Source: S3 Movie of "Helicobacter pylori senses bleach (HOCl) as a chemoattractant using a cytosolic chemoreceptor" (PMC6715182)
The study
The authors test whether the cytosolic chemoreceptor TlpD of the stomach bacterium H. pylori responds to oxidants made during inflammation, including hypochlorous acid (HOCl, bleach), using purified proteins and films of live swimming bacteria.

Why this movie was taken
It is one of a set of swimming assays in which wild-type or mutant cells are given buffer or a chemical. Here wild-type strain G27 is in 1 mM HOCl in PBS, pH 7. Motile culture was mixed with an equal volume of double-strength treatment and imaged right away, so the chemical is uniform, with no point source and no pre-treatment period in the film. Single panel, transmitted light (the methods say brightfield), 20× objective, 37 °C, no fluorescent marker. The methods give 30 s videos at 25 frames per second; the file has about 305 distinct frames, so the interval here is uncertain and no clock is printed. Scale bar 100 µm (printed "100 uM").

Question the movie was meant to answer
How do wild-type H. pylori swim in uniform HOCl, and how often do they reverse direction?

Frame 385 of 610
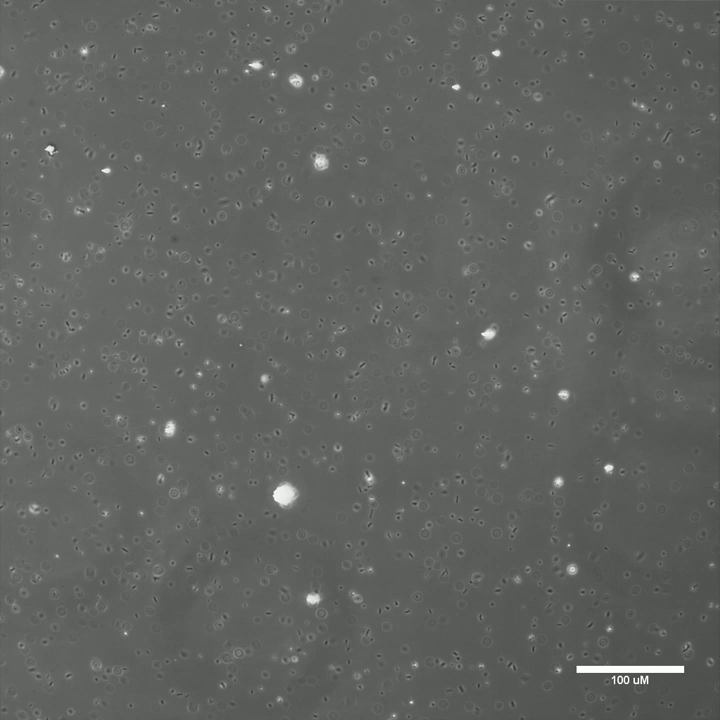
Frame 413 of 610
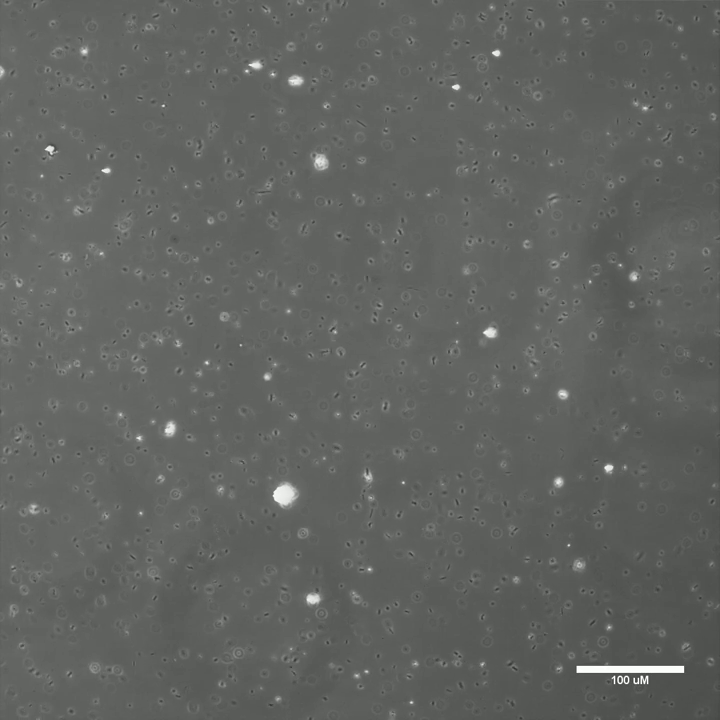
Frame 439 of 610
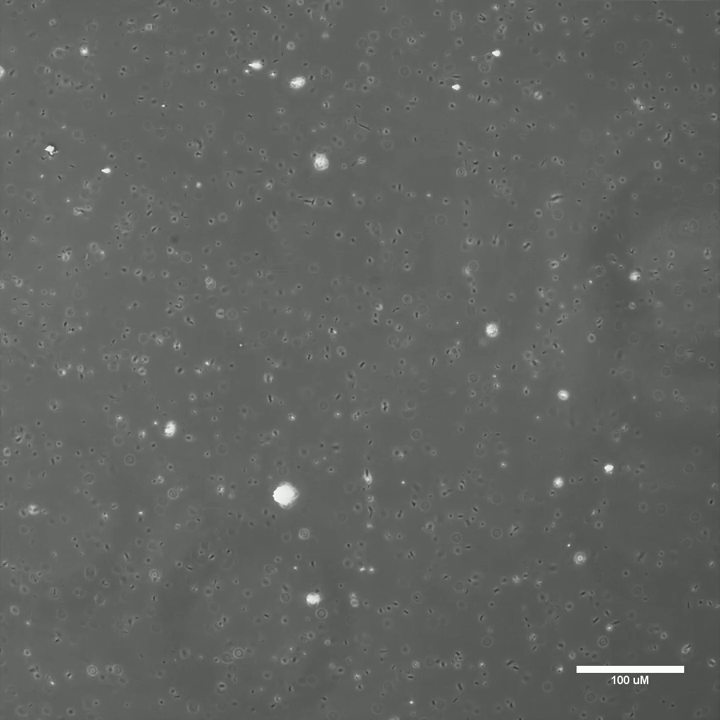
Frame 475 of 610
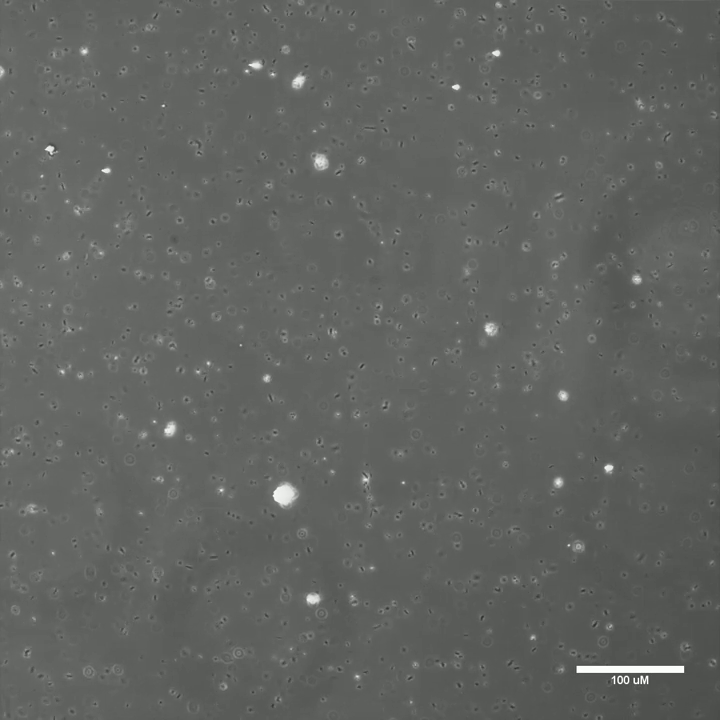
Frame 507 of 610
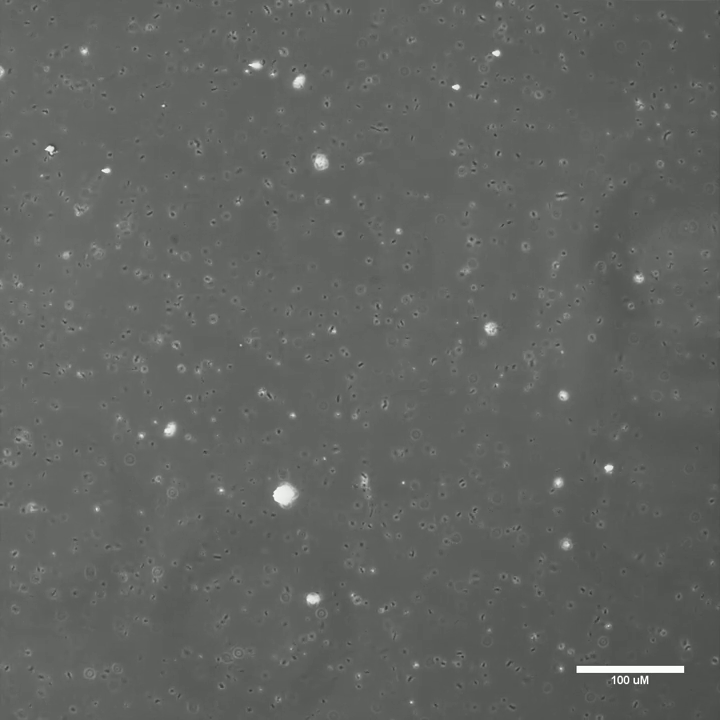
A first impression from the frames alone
The lower-right body travels a smooth, nearly circular counter-clockwise path, not random course changes. The notes describe separate moves (right, up, left, left-down, down). Joined across the sheets, they form one continuous arc of roughly three quarters of a turn: right near 385-413, up 417-470, left 475-507, down-left 522-565, down 574-609. By eye the loop is about 26 µm wide and 28 µm tall. The path is about 70 µm, or roughly 6-7 µm/s if the film lasts 30 s. Pushing by randomly arriving swimmers should give a jagged path. A steady arc fits a body carrying one or a few attached swimmers whose thrust is off-centre, or a chiral aggregate turning near a surface. If so, attached cells keep thrusting in a constant direction for about 11 s, much longer than free-cell run times. A local eddy remains possible, although passive neighbours reportedly move only 1-2 µm.

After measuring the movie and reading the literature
One loose particle glides along a steady arc
In a film of swimming Helicobacter, one loose particle about ten micrometres wide glides for roughly 11 seconds along a smooth near-circle with almost no backward steps, probably pushed off-centre by a few bacteria in lasting contact, although no attached cell could be seen and only 1 of 55 moving particles did this.

One loose body, of 55 that moved more than 4 µm in six films, follows a smooth counter-clockwise arc. The test its proposed cause needs, seeing a cell attached, could not be made: no rod is resolved, and automated contact counts failed their own check, giving zero where cells are visible.

The arc itself is real. In frames 383-609 the body covers about 70 µm inside a 28 x 28 µm box, sweeping 288° about a fitted centre with radius 13.6 µm and 1.6 µm scatter. Turning in that direction starts near frame 313 and totals 375°. Backward steps fall from 21-39% to 1%, and advance doubles. Its backward fraction, 0.01, is the lowest of the 55; the next is 0.07. Swimmer speed and passive diffusion favour a film of about 30 s, so roughly 11 s at 6 µm/s (inference). Stage drift is at most half a pixel, and several stuck bodies move under 0.6 µm.

The count also weakens the claim. The shuffle probability of the turning run, 0.0019, becomes about 0.10 after allowing for 55 candidates. A lucky series of separate pushes is therefore not excluded by turning alone; the lack of backward steps makes it less likely.

By eye, dark cells lie beside the body at frames 277-361 and its ring pattern changes; the steady arc follows. Neighbouring patches do not circulate with it (median slope 0.002), but most are at another height, so a very local eddy remains possible. Stokes drag is near 0.4 pN, which one bacterium could supply (inference). The best reading is lasting, off-centre pushing by one or a few cells (0.60). Attachment is less sure (0.35), because rotation with heading was not shown.

In S1 and S2 other bodies take irregular active-looking paths, and in S2 cell-like spots sit on a moving body's rim. None of five other films shows such an arc. Nothing links it to bleach or genotype. The first reader's comparison with free-cell run times is weak, since many tracks in this treatment show no reversals.

The paper does not report it in the text, Figs 5 and 6, S7 Fig or S2 and S3 Tables. Helical paths of bacteria-driven beads are established. What remains is a single accidental example in H. pylori.

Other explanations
(1) Successive pushes by different swimmers, a chance best case among 55 bodies: explains the earlier jagged motion and many S1/S2 tracks, and selection-corrected run length (~0.10) does not exclude it; against it, 1% backward steps. 0.20. (2) Local eddy: neighbours do not follow, but most are at another height, 20-60 µm away, and some patches last only part of the arc. 0.10. (3) Near-surface chiral turning of a cell-body complex: not separable from the best explanation; pushers circle clockwise and pullers counter-clockwise near a wall, but surface and view are unknown and free swimmers show no handedness (48% counter-clockwise, n=73). (4) The body is itself motile, or drifting: no appendage seen, stage drift negligible. 0.08. (5) Tracking artefact: tracker settings agree and a template tracker follows within 1.7 px. 0.02.

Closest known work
Nearest: PMC5604384 (opened): beads with one or a few attached E. coli, and earlier S. marcescens on 5 µm beads, follow helical paths from near-constant force and torque; without motor reaction torque its simulation gives circles. Same: smooth turning of a bacteria-driven sphere. Left as new: H. pylori, an accidental unengineered body, n = 1, attachment unshown. PMC4932553 (opened): E. coli carried small and large liposomes; 10-20 µm vesicles moved ~2 µm/s, taken as Brownian. PMC6018794 (opened): H. pylori raise particle diffusivity in mucin, mild super-diffusion; no arcs in the passages read. PMC4992151 (opened): entrainment by algae, and a summary of persistent random walks in bacterial baths. PMC7834020 (opened): near-surface circling of H. pylori cells. PMC6023875 (search result only): E. coli bacteriabots.

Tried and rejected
Automated cell-contact counts: failed their positive check twice, so unusable; a first attempt returned nothing. Ring rotation with heading: inconclusive. Heading-aligned crops for an attached rod: none consistent. A dark patch at 341-413 that looked like a passenger stays behind as a nearly stationary defocused cell (net 3.6 µm). Free-swimmer handedness: no bias. HOCl or genotype effect: not claimed; bodies move in buffer and urea, cell and body numbers differ, one film each. Poorly seeded tracks of other bodies in a check were not used.

